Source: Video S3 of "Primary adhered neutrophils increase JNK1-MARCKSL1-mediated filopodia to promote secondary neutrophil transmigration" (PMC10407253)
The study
The authors use cultured human endothelial cells and isolated human neutrophils to ask how neutrophils and the endothelial surface influence each other during transendothelial migration, using live imaging, activity biosensors, inhibitors and knockdown.

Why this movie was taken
It is part of the basic description of the apical (upper) surface of inflamed endothelium, made to examine the nature of its membrane protrusions. Human umbilical vein endothelial cells (HUVECs), treated with TNFα for 24 h to mimic inflammation, express ICAM-1-GFP (green, an adhesion receptor for leukocytes) and LifeAct-mCherry (magenta, F-actin). No neutrophils are described as added here. Single panel: a lattice light sheet recording shown as a 3D surface rendering of both channels, seen obliquely. Methods give volumes about every 7.5 s. The caption states 150 s in total, but the printed clock runs from 0 to 29 s, so its calibration is uncertain. Scale bar 5 µm.

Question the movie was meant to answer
What does the apical surface of inflamed endothelial cells look like over time, and how are ICAM-1 and F-actin distributed on it?

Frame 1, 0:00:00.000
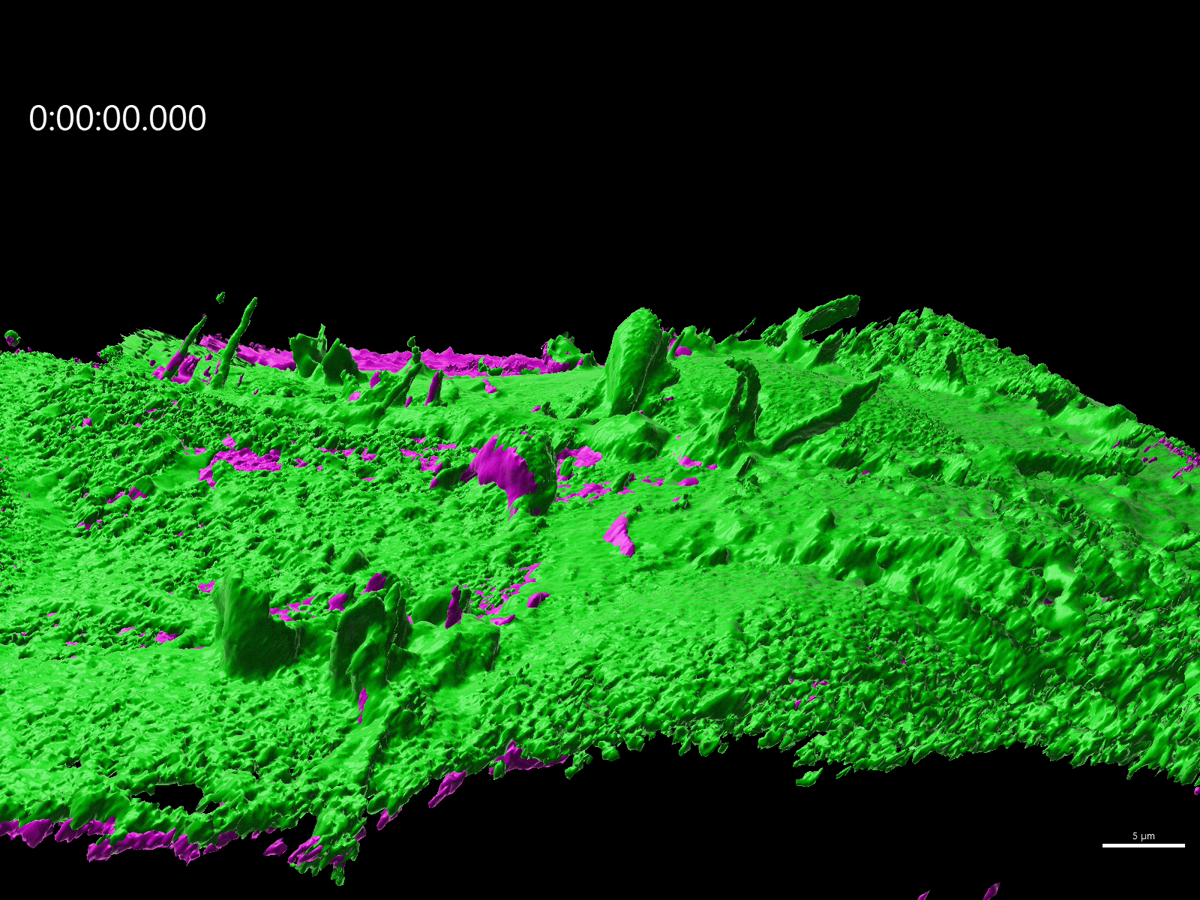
These endothelial cells line the vessel wall, and a day of TNFα has put them into the inflamed state. From other work, TNFα acts through NF-κB to raise ICAM-1, the receptor that neutrophils grip with their β2 integrins (LFA-1 and Mac-1) before crossing. ICAM-1's short tail links to actin through adaptors, but filamin and actin associate with it mainly once it is clustered, and ICAM-1-GFP can itself induce dorsal filopodia [PMC2893160]. Without neutrophils, most ICAM-1 is therefore probably carried on membrane that actin shapes. ICAM-1-GFP is introduced here, so its abundance does not measure induction and it may add protrusions of its own. The movie tests what protrusions form without a neutrophil, and whether they persist.

At the start, the apical membrane is already far from flat. ICAM-1 covers nearly all of it, including slender fingers and broad upright sheets that rise several micrometres. The fingers resemble filopodia or large microvilli, and the sheets resemble apical ruffles. LifeAct-labelled F-actin is outermost only in patches, at the edges of the rendered region and in a few protrusions, one a prominent ridge. The same recording rendered one channel at a time shows LifeAct beneath most of the ICAM-1 surface, and ICAM-1 on the ridge as well. Yet the tall rear sheet and the foreground sheets have no matching LifeAct sheet. Actin there may be too thin to detect, or these sheets may belong to an overlapping cell with little LifeAct. The broad swelling is probably a cell body raised over its nucleus.

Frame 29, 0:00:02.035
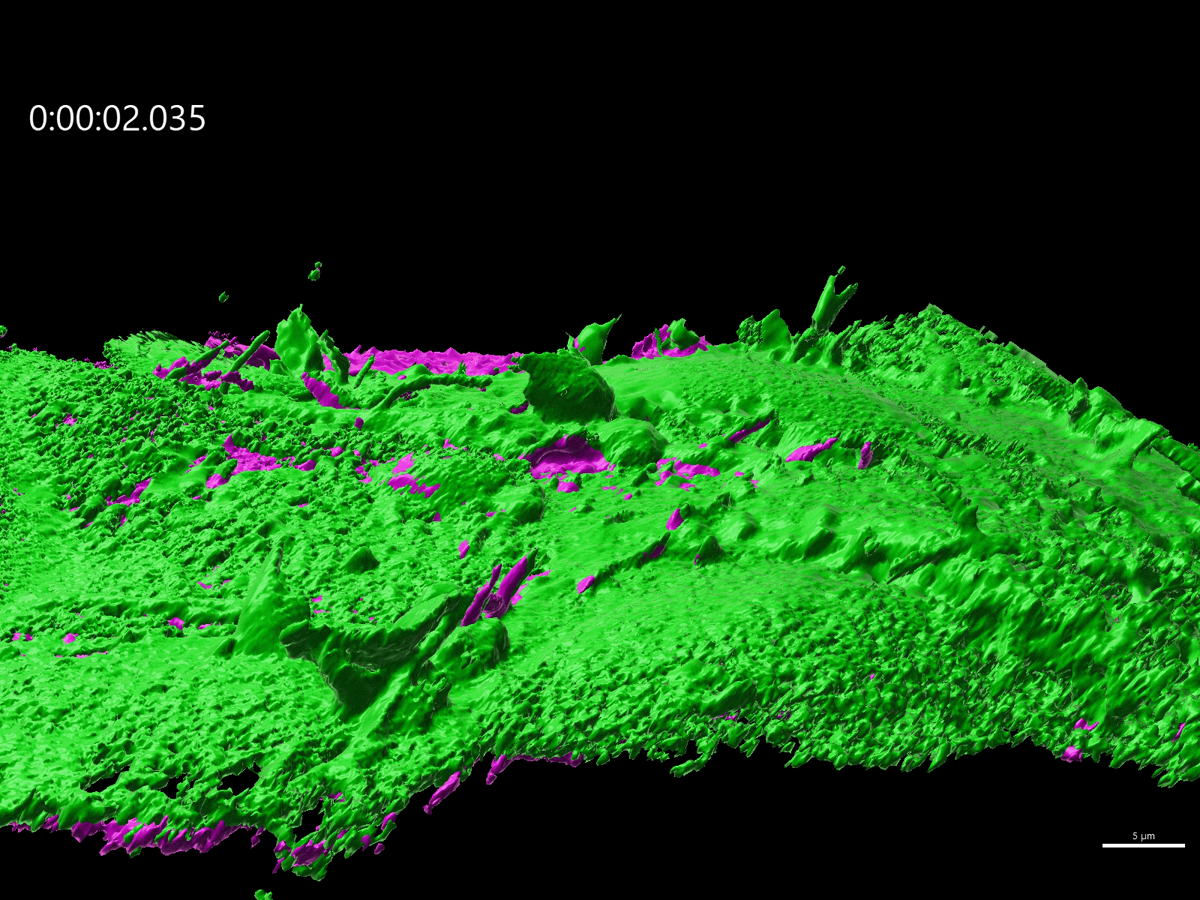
The endothelium is actively remodelling its apical protrusions without any visible neutrophil contact. This takes two volume steps: about 15 s at the stated 7.5 s interval, or 10 s if the movie's 30 volumes fill the captioned 150 s. The broad contour of the cell body stays put, but the fine nubs on it are largely re-patterned from one volume to the next, probably by turnover of short microvilli, although faint signal near the rendering threshold would also flicker. In the foreground, separate upright sheets give way to a broad, folded, cup-like sheet that then leans over. The tall rear sheet becomes lower and broader and bends, and a forked finger now stands near the raised cell body.

The prominent F-actin ridge proves short-lived: it splits into a patch and a narrow ridge, then leaves mostly flat patches. Meanwhile, paired LifeAct-rich rods become longer beside the foreground sheet. This suggests rapid local assembly and disassembly, probably of bundled filaments in the rods. Arp2/3-branched actin would be expected in the large sheets, but LifeAct rendered alone still shows almost none there. Bending may be partly passive, and sparse sampling makes individual fingers hard to follow. ICAM-1 remains on the reshaped membrane, so the receptor's presentation shifts with it.

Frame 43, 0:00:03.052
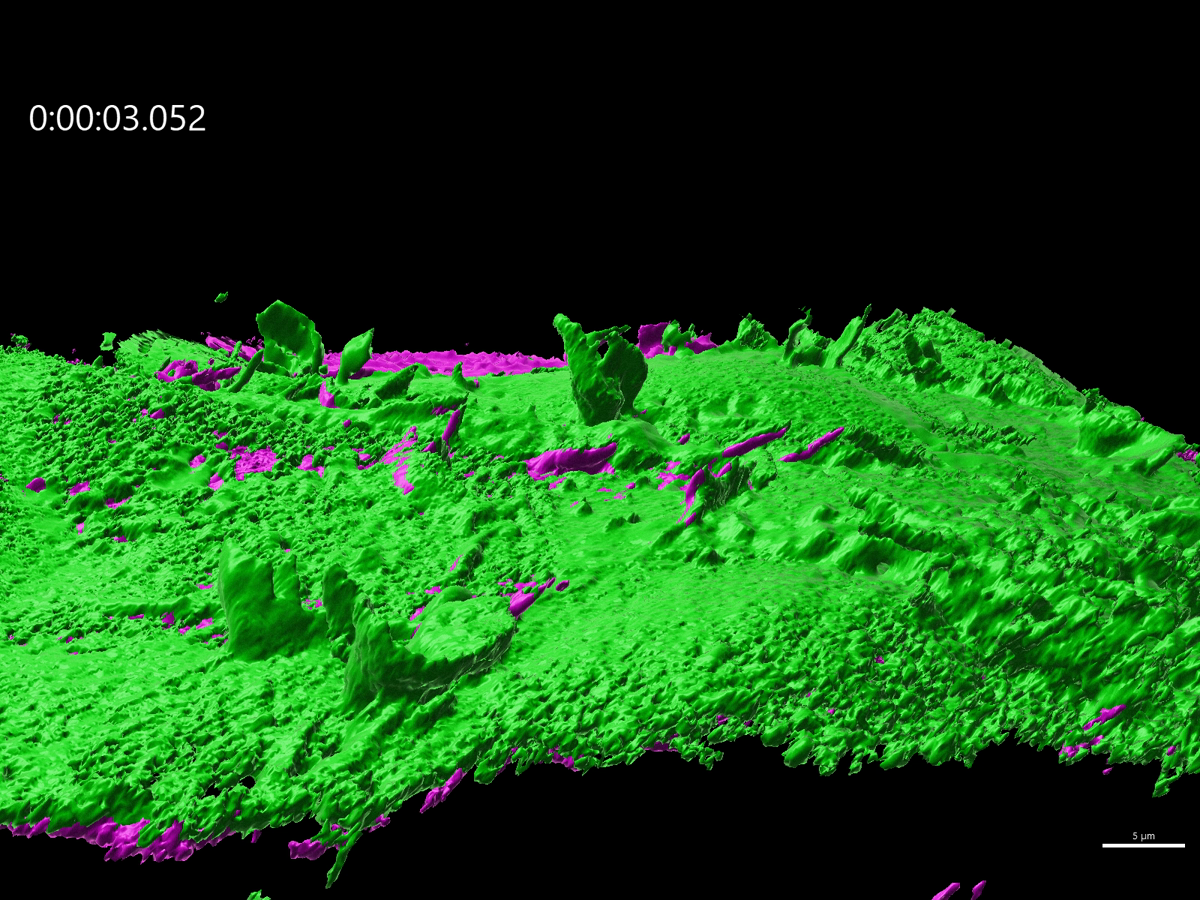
The endothelium rebuilds its apical ruffles at the same sites rather than simply letting them collapse. Within one volume step (about 5–7.5 s), the leaning foreground fold is replaced by a broad, notched upright sheet and a curved wall partly enclosing a patch of apical membrane. Farther back, the rounded, folded sheet becomes a taller one with a finger-like corner. Recurrence at these sites could mean locally sustained actin assembly, perhaps driven by Rac, or unfolding of existing membrane. LifeAct is detectable in only a small part of either sheet when it is rendered alone, so this movie does not show the actin that would drive them. The curved wall resembles a macropinocytic cup, but no closure or uptake is visible.

The fingers turn over too: the forked one beside the raised cell body is now shorter and leaning. The paired LifeAct rods shrink to fragments while longer rods appear on the cell body's flank, consistent with bundles disassembling and forming, or being covered and exposed by the ICAM-1 surface. The reshaped sheets remain ICAM-1-coated, so the receptor is repeatedly raised and repositioned without visible neutrophil contact.

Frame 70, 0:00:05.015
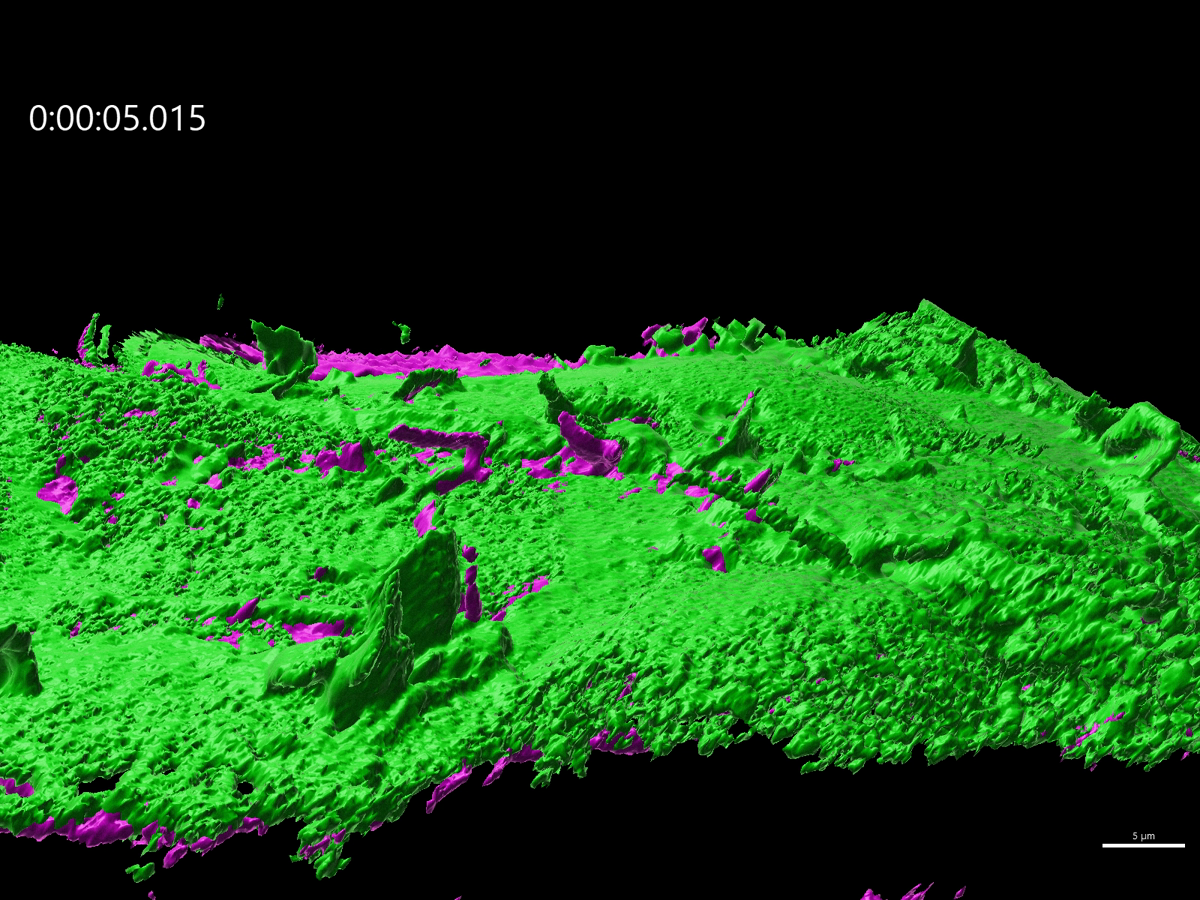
The endothelium keeps cycling its protrusions, and ruffles now rise and collapse side by side over two volume steps (about 10–15 s). In the foreground, the notched sheet and curved wall first give way to two facing sheets forming an open pocket, then to one tall, pointed blade. The macropinocytic reading therefore weakens, though closure between volumes could be missed. The rear sheet curls into a hood and then shrinks to a remnant, while the LifeAct patch beside it rises into a stout projection.

A long needle with LifeAct and ICAM-1 interleaved along it appears between these sites, and by the next volume a sharply bent rod occupies its place. If they are the same structure, a bundle probably buckled or toppled, perhaps as its base reorganised. Rendered alone, ICAM-1 runs along nearly the whole needle, so LifeAct showing on its outside reflects two closely apposed signals rather than membrane lacking ICAM-1. The large pocket, blade and hood differ: they carry ICAM-1 but little or no detectable LifeAct. The surface therefore bears two kinds of protrusion, some with both markers and some with ICAM-1 alone at this sensitivity.

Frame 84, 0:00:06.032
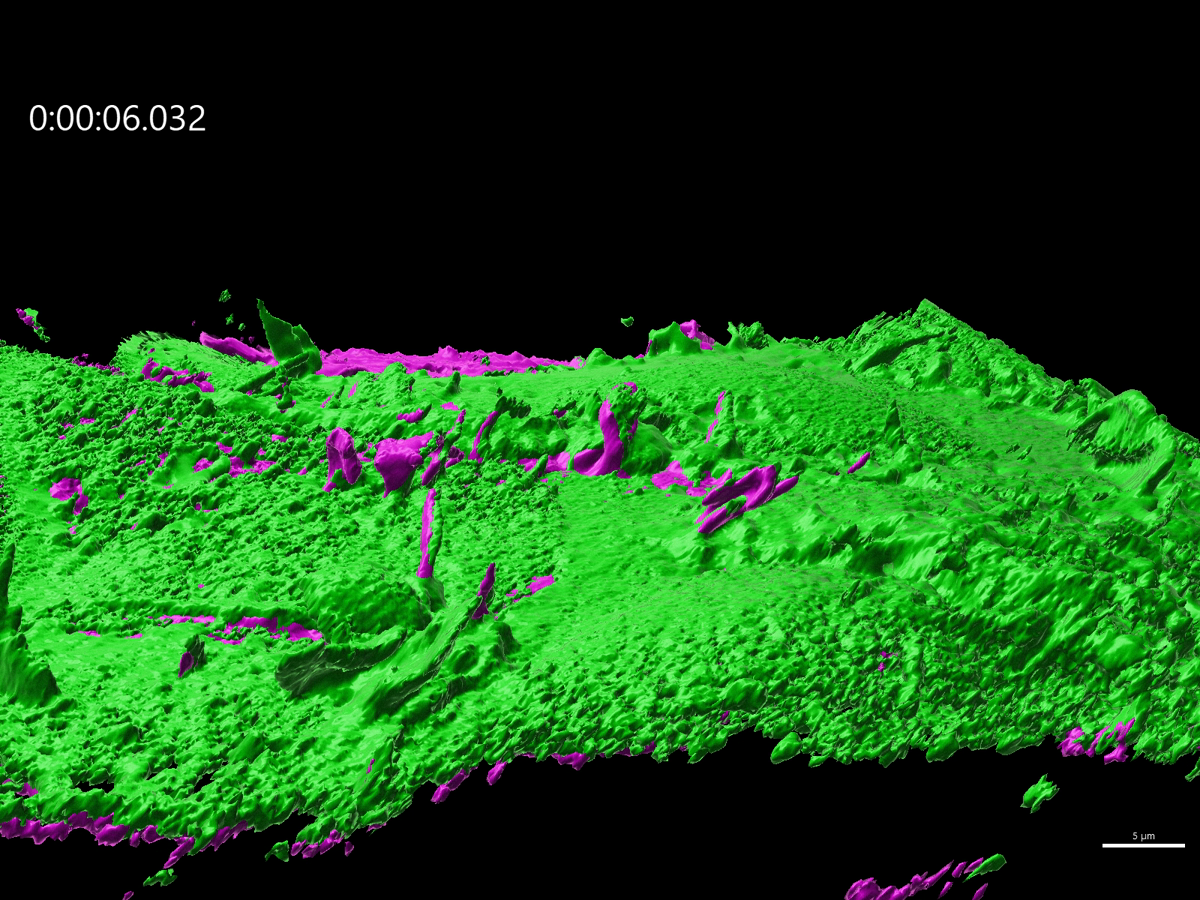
The endothelium now lowers its largest ruffle while F-actin-rich protrusions stand up nearby, all within one volume step (about 7.5 s if the stated interval applies). The tall foreground blade is reduced to low, curved folds lying along the apical membrane, still ICAM-1-coated. Actin support may have been lost at its base, or the sheet may have folded over. Folding back could trap fluid, but no vesicle is visible.

Just behind it, a long, straight LifeAct rod stands where only a small patch showed, probably a bundle that grew or was uncovered as the sheet fell. The bent rod is gone, with stout LifeAct projections and thin rods near its site; the neighbouring projection is now a curved finger. On the cell body's flank, several LifeAct rods lie nearly parallel, perhaps ribs of a thin ruffle whose ICAM-1 signal falls below threshold. Many of these arise along the same patchy actin band, suggesting a preferred assembly zone, possibly a cell border, though no junction marker tests this.

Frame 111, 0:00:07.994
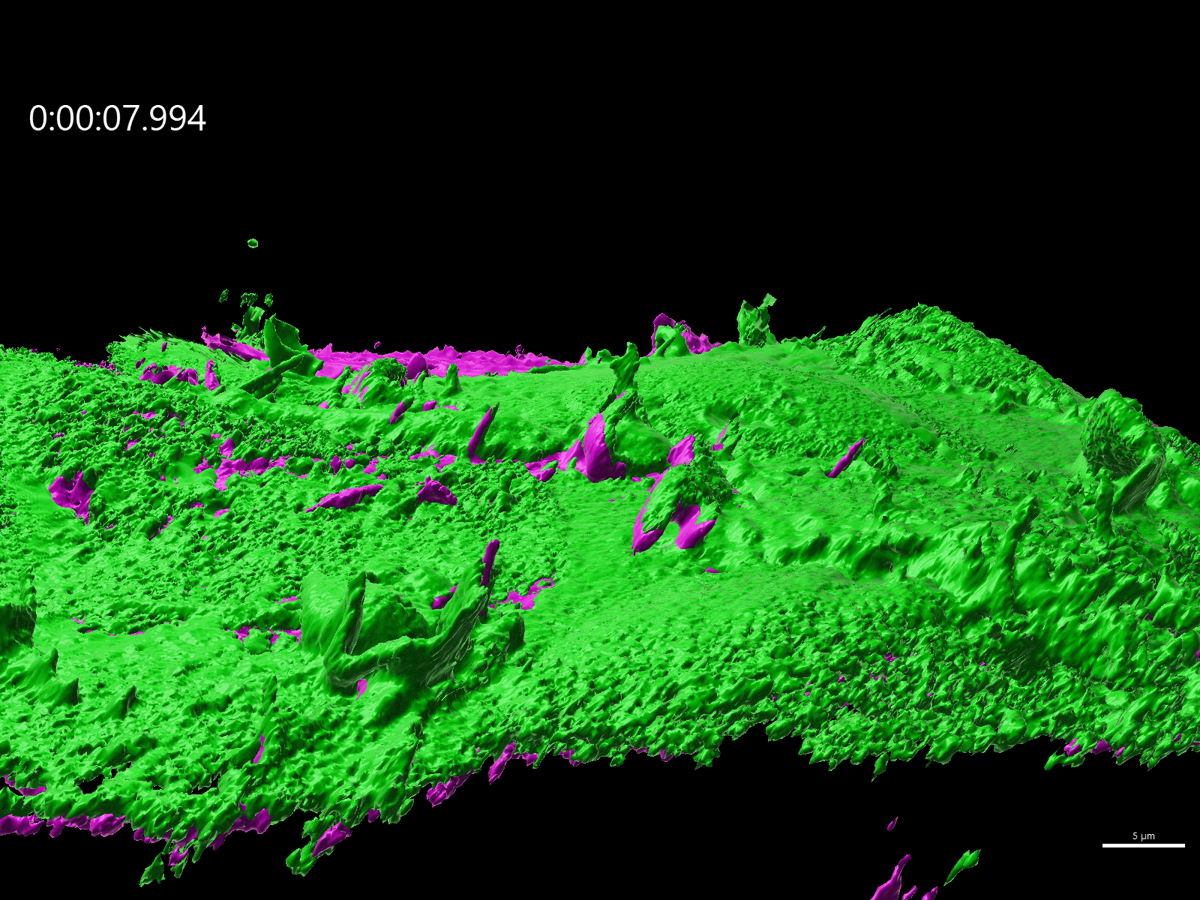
The endothelium re-raises a ruffle where one had just collapsed, again within a single volume step. The low foreground folds become an upright, ICAM-1-coated sheet joined to a curved wall around an open pocket. Such quick recovery favours a site that stays primed for actin assembly, or stored folded membrane that re-erects. The cup shape revives the macropinocytosis possibility, but it remains open, with no visible uptake.

F-actin-rich protrusions change the opposite way nearby: the long straight rod disappears, and the stout projections give way to low, elongated pieces along the surface, as if toppled or disassembled. The actin band beneath them persists, so the assembly zone outlasts its individual protrusions.

On the cell body's flank, the parallel LifeAct rods are replaced by an ICAM-1-coated fold with LifeAct-rich prongs at its edges. This modestly supports the idea that they were ribs of a thin ruffle, although a new fold could have formed there. Slender ICAM-1-coated fingers also rise elsewhere on the cell body.

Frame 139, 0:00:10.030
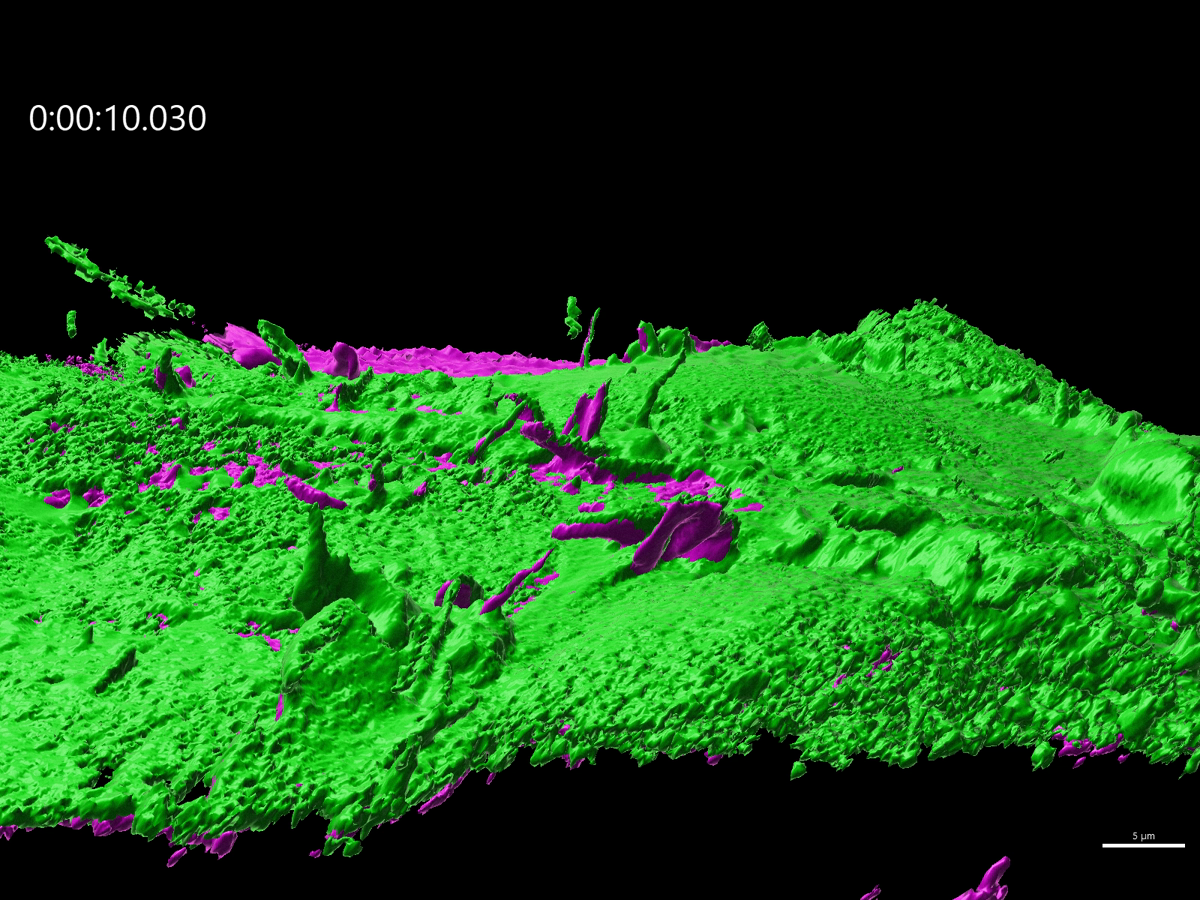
The endothelium takes its foreground ruffle through another rise and fall over three volume steps (about 15–22 s). The open pocket becomes a tall, creased sheet, which broadens and leans over, then drops within one step to a pointed remnant and low ICAM-1-coated folds. The sudden drop after leaning suggests lost basal support or folding-over. It could have trapped fluid, but no vesicle is visible. Even at its largest, this sheet shows almost no LifeAct when that channel is rendered alone.

On the cell body's flank, the pronged ICAM-1-coated fold gives way to stout LifeAct projections and then to broad LifeAct-rich sheets. ICAM-1 rendered alone also forms sheets there, so these carry both markers, with LifeAct merely outermost. The flank and foreground ruffles thus differ in detectable F-actin, not in bearing ICAM-1.

Along the persistent actin band, several rods stand up, then most shorten or disappear before differently angled ones appear, supporting repeated local assembly. A slender ICAM-1-coated finger on the cell body goes from hooked to nearly straight; if it is the same finger, it is flexible. Beyond the rear margin, an ICAM-1-bearing sliver several micrometres long hangs clear of the surface and shifts upward and away. It may be a thin flap whose base is too faint to render, or shed membrane.

